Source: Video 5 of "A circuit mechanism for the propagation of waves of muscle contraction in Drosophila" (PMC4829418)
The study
The authors examine how interneurons and motor neurons repeated in each segment of the Drosophila larval ventral nerve cord relate to the muscle contraction waves of crawling, using calcium imaging, electron microscopy wiring maps, electrophysiology and optogenetics.

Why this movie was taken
An isolated nervous system still produces crawling-like motor activity, either forward (posterior to anterior segments) or backward (anterior to posterior). The movie records two cell types together during such activity: A27h, a segmentally repeated interneuron, and aCC motor neurons. The preparation is an isolated third-instar larval CNS, genotype 36G02-GAL4, eve-GAL4>20xUAS-GCaMP6m. Both cell types carry the same calcium indicator, GCaMP6m, so colour does not separate them; the caption says arrows mark A27h. The display is pseudocoloured, apparently blue for low and red for high signal. After a title card there is a single image panel under a text label; one section is labelled "Backward motor activity". Imaging by spinning disk confocal at 20 frames/s according to the methods; playback double speed. No clock or scale bar is visible in the frames seen, and the orientation of the nerve cord is not stated.

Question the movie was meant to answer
How does calcium activity in A27h neurons relate to that in aCC motor neurons, in each direction of motor activity?

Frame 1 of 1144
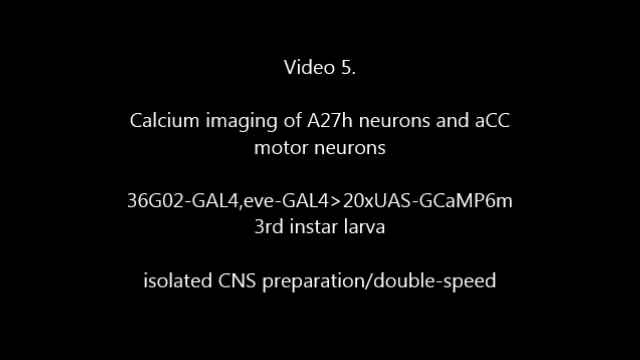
The system is the ventral nerve cord of a third-instar fly larva, a chain of similar segmental circuits that drives crawling. In each abdominal segment, on each side, an aCC motor neuron normally excites a dorsal body-wall muscle, and interneurons such as A27h help decide when motor neurons fire. Recruiting the segments one after another produces a wave: posterior to anterior for forward crawling, anterior to posterior for backward crawling. Because the isolated CNS has lost its muscles and sensory feedback, any waves here must be generated by the central circuits themselves ("fictive" crawling).

GCaMP6m brightens when calcium enters active neurons, so it reports spiking indirectly and outlasts it. Both cell types carry it, so they must be told apart by position and by the arrows on A27h. aCC activity serves as the readout of wave direction and of each segment's turn. If A27h drives motor output in both directions, it should light up with aCC in both; if it belongs to one direction's circuit, it should stay quiet in the other. Correlation alone will not show that A27h excites aCC.

The opening frame is only a title card naming the cells, genotype and preparation, so the cord's activity state is not yet visible.

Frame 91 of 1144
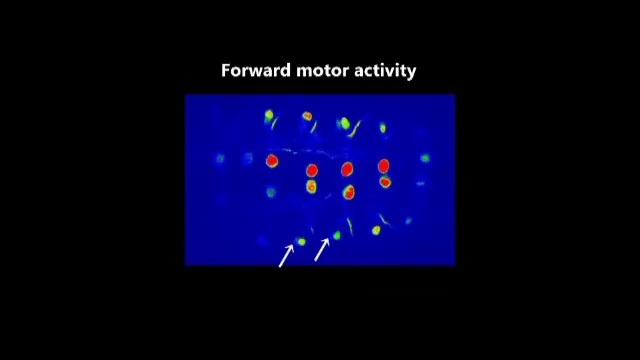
The cord now shows its repeated segmental layout in the section labelled forward motor activity. Two columns of large cell bodies flank the midline. These are probably the aCC motor neurons, which lie dorsally near the midline in other preparations. The arrows identify smaller, more lateral cells as A27h, and matching cells on the opposite side are probably their partners. Short oblique processes between the columns could be aCC axons leaving for the nerve roots or A27h neurites; one frame cannot settle which.

GCaMP6m signal is high in medial cells of about four neighbouring segments and moderate in the lateral cells beside them, while cells at both ends are dim. That could be several segments active together, as calcium outlasts spiking, but resting indicator level and focal depth also vary between cells. The weaker medial cell in one pair may reflect either. With no earlier view of these cells, neither a wave nor A27h recruitment is yet shown.

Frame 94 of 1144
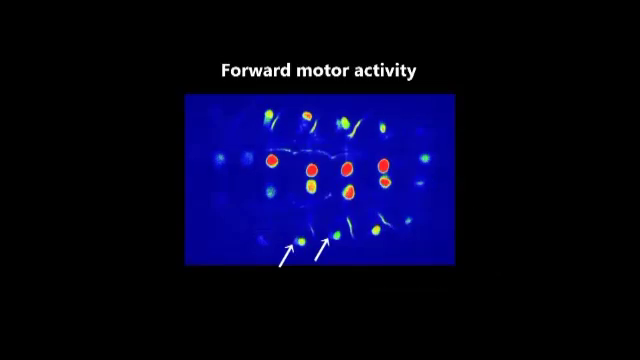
No new recruitment of aCC or A27h is visible over this fraction of a second. The arrowed A27h cells and the medial, probable aCC cells hold their GCaMP6m levels, and the dim cells at both ends stay dim, so no wave front has moved from one segment to the next. The interval is probably too short to tell: fictive waves in isolated larval cords typically take seconds to travel, and somatic GCaMP6m signal decays slowly. The steady medial signal therefore fits either resting indicator level or lingering calcium, and cells at the top of the display range could hide further rises.

A thin process running lengthwise beside the medial cells spans several segments. It may be made of neurites linking neighbouring segments, possibly A27h axons, but their origin cannot be traced. Its slightly clearer outline appears all at once along its length, which suggests video compression rather than a calcium rise.

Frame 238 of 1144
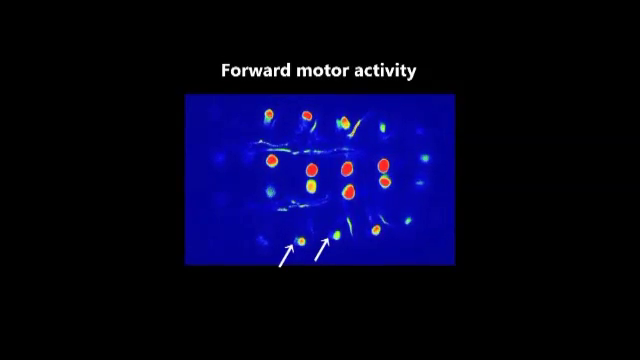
The cord has generated one complete fictive forward wave, and A27h took part in it. The A27h cell under the arrow nearer the posterior end rises first, then the one a segment ahead. When the latter is high, the dim probable aCC cells farther anterior also rise, as does a lateral cell, probably another A27h. All then fall back. This sequence fits A27h recruitment with the forward motor wave, but does not show which cell type leads within a segment.

The mid-cord medial cells stay bright between waves, so their high signal is mostly resting level, not several segments active together as I considered earlier. Some posterior cells dip below that level just after the wave, perhaps because inhibition or reduced excitation follows it.

Longitudinal neurites brighten during the wave, reaching ahead of the most active cell bodies, and are bright again now. With one posterior lateral cell rising, this probably marks the start of another wave.

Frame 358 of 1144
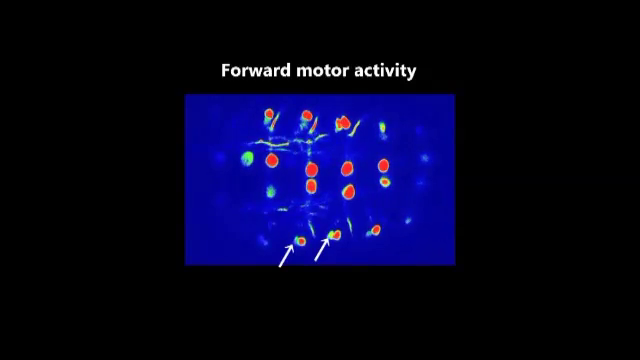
The cord starts a recruitment that stalls before the arrowed A27h cells, pauses, and then generates another forward wave. In the stalled attempt, lateral cells at the posterior arrow, one segment behind it and across the midline brighten with the oblique processes and longitudinal neurites. Each arrow points to a close pair, and the brighter member at the posterior arrow is the one that rises. The dimmer member at each arrow tip, probably A27h, stays flat, and no anterior medial cell is recruited. Only a faint companion one segment behind, perhaps that segment's A27h, rises. Excitation may have been too weak to recruit the next A27h, but the movie cannot say whether that missing step stopped the wave.

After the pause, the tip cell at the posterior arrow rises strongly, the one at the anterior arrow begins to follow, and matching cells rise across the midline. One intermediate medial cell, probably aCC, rises with the posterior A27h, a dim more anterior one lights up, and posterior medial cells dim. A27h and aCC are recruited together again, though saturation hides further rises in the brightest cells.

Longitudinal neurites brighten most anteriorly, with fine crosswise branches, probably active arbors near the wave front. The repeated posterior dip fits reduced drive or inhibition after the wave passes.

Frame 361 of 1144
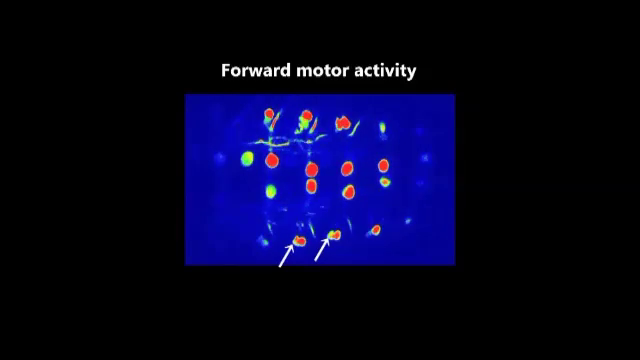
The forward wave moves on toward the anterior, and A27h and probable aCC neurons rise together at its front. At the more anterior arrow, the smaller cell at the tip brightens steadily until it rivals its persistently bright neighbour, while the cell at the more posterior arrow changes little. This handover from one tip cell to the next supports taking the varying member of each close pair as A27h. The matching lateral cell across the midline also rises, so recruitment is bilateral.

A dim medial cell about one segment farther anterior climbs over the same frames, and the more anterior one also rises. An oblique process and a lateral cell ahead of the arrows begin to brighten. Because cell bodies need not align with the segments they control, this offset cannot rank A27h against aCC.

Longitudinal neurites on the arrowed side fade while nearby cell bodies still rise, probably because calcium turns over faster in thin processes than in somata.

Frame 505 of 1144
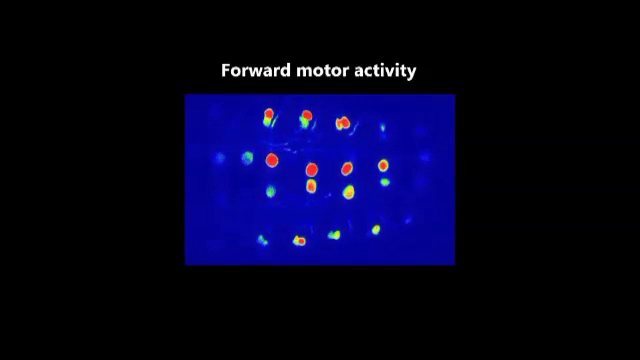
The cord finishes one forward wave, rests briefly, then carries a second to the anterior, with A27h recruited in turn again. As the first wave decays, the most anterior medial cell flickers up and A27h falls. The posterior-end medial cell, probably aCC, then rises and fades. A posterior lateral cell follows, then both formerly arrowed A27h cells with the anterior medial cells. A27h now falls more at the posterior position than at the anterior one, as expected once the wave has passed.

The posterior oblique processes brighten while nearby lateral cells are near their lowest and posterior medial cells are high, so they are more probably aCC axons than A27h neurites. Longitudinal neurites on both sides brighten before anterior cell bodies rise, perhaps reflecting excitation passed forward between segments.

The bright medial cells also rise and fall with the wave, so I overstated their steadiness, and the posterior dip may simply be each cell's response ending rather than inhibition.

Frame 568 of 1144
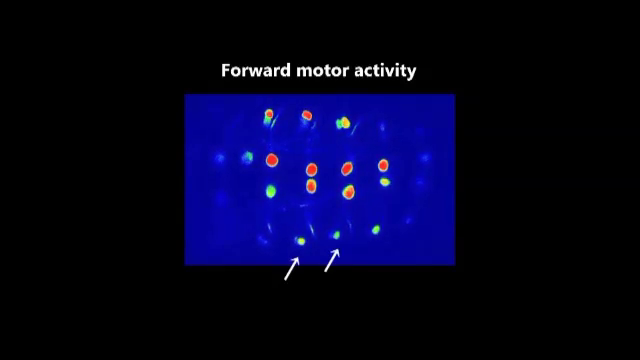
The cord ends one forward wave and then activates anterior medial cells almost at once, without A27h. The A27h cells, now arrowed again, decline with their lateral partners and stay low as the earlier wave clears. The posterior medial cells, probably aCC, rise and begin to fall. Then at least four more anterior medial cells, on both sides of the midline, step up within about 4 frames of each other. In the earlier waves the same cells took 10 to 16 frames in sequence. This looks more like a near-synchronous switch from posterior to anterior than a wave travelling segment by segment. Some of these cells weaken soon afterward, while another keeps climbing.

The oblique processes switch with them: posterior ones fade just before anterior ones brighten. This strengthens their reading as aCC axons. The lateral cells, including the bright neighbours of A27h, do not join, and the longitudinal neurites do not flare as they did in full waves. The change builds over several frames while other cells decline smoothly, so a splice is unlikely.

aCC can therefore probably be driven without A27h here, by other premotor neurons. Because this differs from the full waves, it does not show that A27h is uncoupled from aCC within them.

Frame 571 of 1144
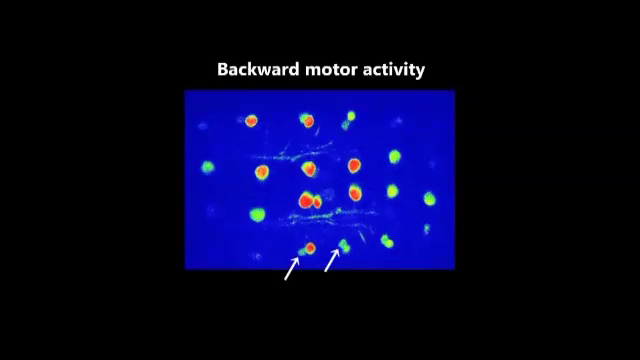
The movie now turns to the backward motor program, in which the cord should recruit aCC neurons from anterior to posterior. The cells and neurites are in a new arrangement and the background is brighter, so this is a separate recording or focal plane. The differences from the last frame are not a neural response, and brightness cannot be compared across the cut.

At both arrows, A27h is probably again the dimmer member of a close lateral pair, with moderate GCaMP6m signal beside a brighter neighbour. Mid-cord medial cells, probably aCC, are bright and those toward the ends weaker, much as they were at rest in the forward section. This need not mean that several segments are firing.

Longitudinal neurites are visible on both sides. In the forward section they brightened with waves, so they could be active here, but resting indicator or focus could also reveal them. The test is whether A27h rises as aCC activity travels backward. No wave is yet shown.

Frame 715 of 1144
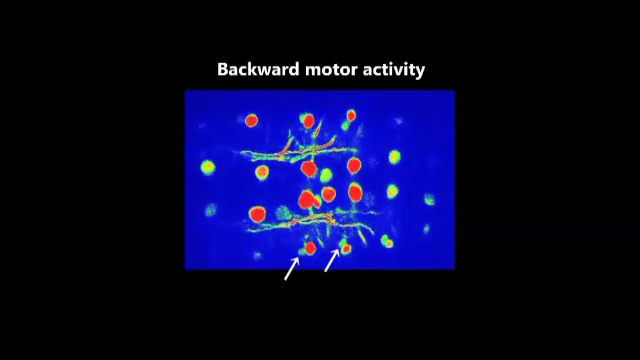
The cord starts a backward wave, recruiting medial cells, probably aCC, while arrowed A27h stays nearly silent. After a quiet spell, in which a cell at the far end brightens briefly on its own, the foremost medial cells jump on one side and then, about 15 frames later, on the other. Mid-cord cells climb with them. Activity then holds for some 30 frames before a second surge, with bright neurites, moves along the cord. By then the first cell at the leading end is falling, cells farther along reach the top of the range, and those at the far end have barely risen. That progression implies the leading end is anterior, and the hold suggests that starting a wave and passing it on are separate steps.

At both arrows, A27h stays close to its resting level although its neighbour brightens, clearest at the more posterior arrow. The neighbour is unidentified: eve drivers can label RP2, but RP2 usually lies near the midline with aCC (PMC3098771). Selective silence beside an active cell argues against poor focus hiding a response, and suggests aCC is driven by other premotor neurons here.

Longitudinal and oblique neurites flare without the arrowed A27h somata, so they probably include motor neuron arbors. Two previously faint cells near the midline also light up; their identity is unclear.

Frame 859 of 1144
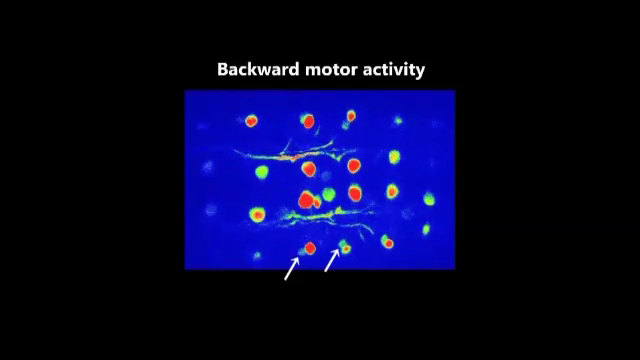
The cord completes the backward wave and generates a second, again recruiting medial cells (probably aCC) with no clear response at the arrowed A27h cells. As the first wave ends, anterior cells fall while those toward the posterior end peak and decline. Soon the foremost cells on one side rise strongly and hold, while the opposite side gives only a weak, brief rise. The opposite side joins about 40 frames later. Mid-cord cells and neurites then flare, and posterior cells climb as anterior ones dim. The wave again forms in two steps, and its repetition confirms the direction of travel.

At both arrows, A27h changes little through both waves, while its unidentified neighbour at the more posterior arrow falls and rises with each. In the matching pair across the midline, the dimmer cell rises briefly with the neurite flare, far less than A27h did in forward waves. That may be overlapping arbor signal or a small response. A27h is probably not needed to excite motor neurons here. In other work, the descending GABAergic neuron Pair1 is active in backward fictive waves and inhibits A27h (PMC6097840); that inhibition could explain the silence but is not tested here. These particular cells have not been shown responding in a forward wave.

The unidentified midline pair also rises again, one cell earlier and longer than the other, so these are probably regular participants in backward activity.

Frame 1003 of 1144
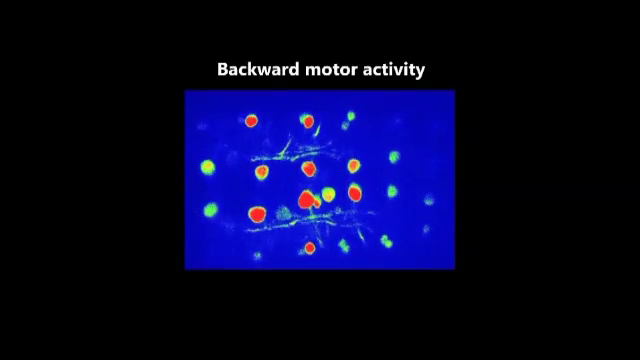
The cord finishes the second backward wave, rests, and begins a third from the anterior end, again without a visible A27h response. The posterior medial cells, probably aCC, and the active neighbours of the posterior A27h cells decline first. Meanwhile, the foremost medial cells on one side brighten to a moderate level, hold it and then sag. They were dimmer in the quiet spell before the first wave, so this is probably sustained activity on one side rather than a return to rest.

That side then rises again, slightly ahead. About 15 frames later the opposite side follows more dramatically: its second medial cell jumps to the top of the range and the cell ahead of it rises from near darkness. Both sides then hold, as at the start of earlier waves. Anterior recruitment is therefore staggered between sides and unequal in size. Oblique processes and anterior neurites brighten while both A27h cells, no longer arrowed, stay near rest. Posterior medial cells remain low, so the wave has not reached them and the posterior A27h is not yet tested again.

Cells near the midline light up with this onset too, consistent with a role early in backward waves.

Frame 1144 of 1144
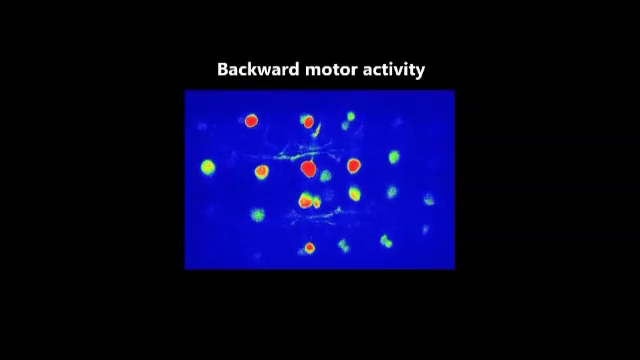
The cord carries the third backward wave through to the posterior end, and the arrowed A27h again largely stays out of it. After the hold, neurites flare on both sides and anterior medial cells, probably aCC, fade as posterior ones peak and then decline. At the formerly arrowed positions, the active neighbour of the posterior A27h rises steeply while A27h changes little. In the matching pair across the midline, the dimmer cell again rises briefly with the neurite flare, less than A27h did in forward waves. The posterior A27h has now been tested again.

After the lull, activity returns on one side only. The two foremost medial cells rise and hold, then the next medial cell, a nearby midline cell and a more posterior medial cell brighten in turn with an oblique process, while opposite medial cells keep fading. This is a one-sided anterior-to-posterior recruitment, perhaps a failed or beginning wave; in other isolated cords, asymmetric activity often accompanies backward waves and resembles turning (PMC4637366). The movie ends before it resolves.

Together, the sections associate A27h with forward rather than backward motor waves. In the full forward waves it rises almost in step with nearby medial cells. They do not establish that A27h excites aCC, or why it stays largely silent in backward waves.

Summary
The larval nerve cord crawls by recruiting segmental motor circuits in sequence. Here it does so without muscles or sensory feedback, so central circuits generate the waves. GCaMP6m reports calcium, a delayed proxy for spiking. Times are frame numbers, as no clock is visible.

In the forward section (by frame 91 to about 568), three full waves travel posterior to anterior through medial cells, probably aCC (about 115–185, 335–400 and 450–505). A27h rises segment by segment in each, about 8 frames apart at the two arrows in the first wave, then falls. One recruitment stalls (about 226–280): posterior lateral cells rise but the arrowed A27h cells stay flat. Near 553, anterior medial cells step up almost together without A27h.

The backward section (about 571–1144) is a separate recording or focal plane. Three waves travel anterior to posterior (starting near 645, 750 and 945), each with an anterior onset, a hold, then a surge along the cord with bright neurites. Arrowed A27h stays near rest, while a close, unidentified lateral neighbour rises. A final one-sided activation is unresolved when the movie ends.

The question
A27h activity accompanies aCC waves in forward but not clearly in backward motor activity. In all three full forward waves, each arrowed A27h reaches half its rise within about 2 frames of a medial cell just anterior to it. In all three backward waves, arrowed A27h changes little beside an active neighbour; one dim cell across the midline rises briefly and modestly with the neurite flare, which may be overlapping arbor signal.

The movie answers the directional question fairly clearly, but the timing only partly. Saturation, slow calcium and uncertain segmental matching hide which cell leads. The step near 553 suggests aCC can be activated without A27h even in the forward section. Cell identities beyond the arrows are inferred, and the backward-section A27h cells were not shown responding forward. Causation is not tested here; elsewhere, current injected into A27h depolarises aCC (PMC8282269), and Pair1, active in backward waves, inhibits A27h (PMC6097840).

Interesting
1. Two cells near the midline, one on each side, light up in every backward wave, one early and the other with the surge. They could be pCC interneurons, which lie beside aCC and are weakly labelled by an eve driver (PMC3098771), or other neurons favouring backward activity. Their recruitment is clear; identity and direction preference are not, as they were not identified in the forward section. Test: image both directions in one cord, label single cells, then silence them.

2. Backward waves begin unevenly on the two sides, with foremost cells offset by about 15 frames (near 650 and 960), and hold before spreading; the last activation stays one-sided (1083–1144). Left and right circuits may start separately and need coupling across the midline before a wave travels. Fairly sure of the asymmetry, which is reported with backward waves in other cords (PMC4637366); unsure of the link to spread. Test: volumetric imaging while silencing commissural neurons.

3. A posterior recruitment stalls while the arrowed A27h cells stay flat, although their neighbours respond (226–280). Recruiting the next A27h may be the step that lets a forward wave continue. Low confidence, from one event, and A27h silence could be a consequence of failure. Test: silence or activate one segment's A27h as a wave arrives and record motor neurons ahead of it.

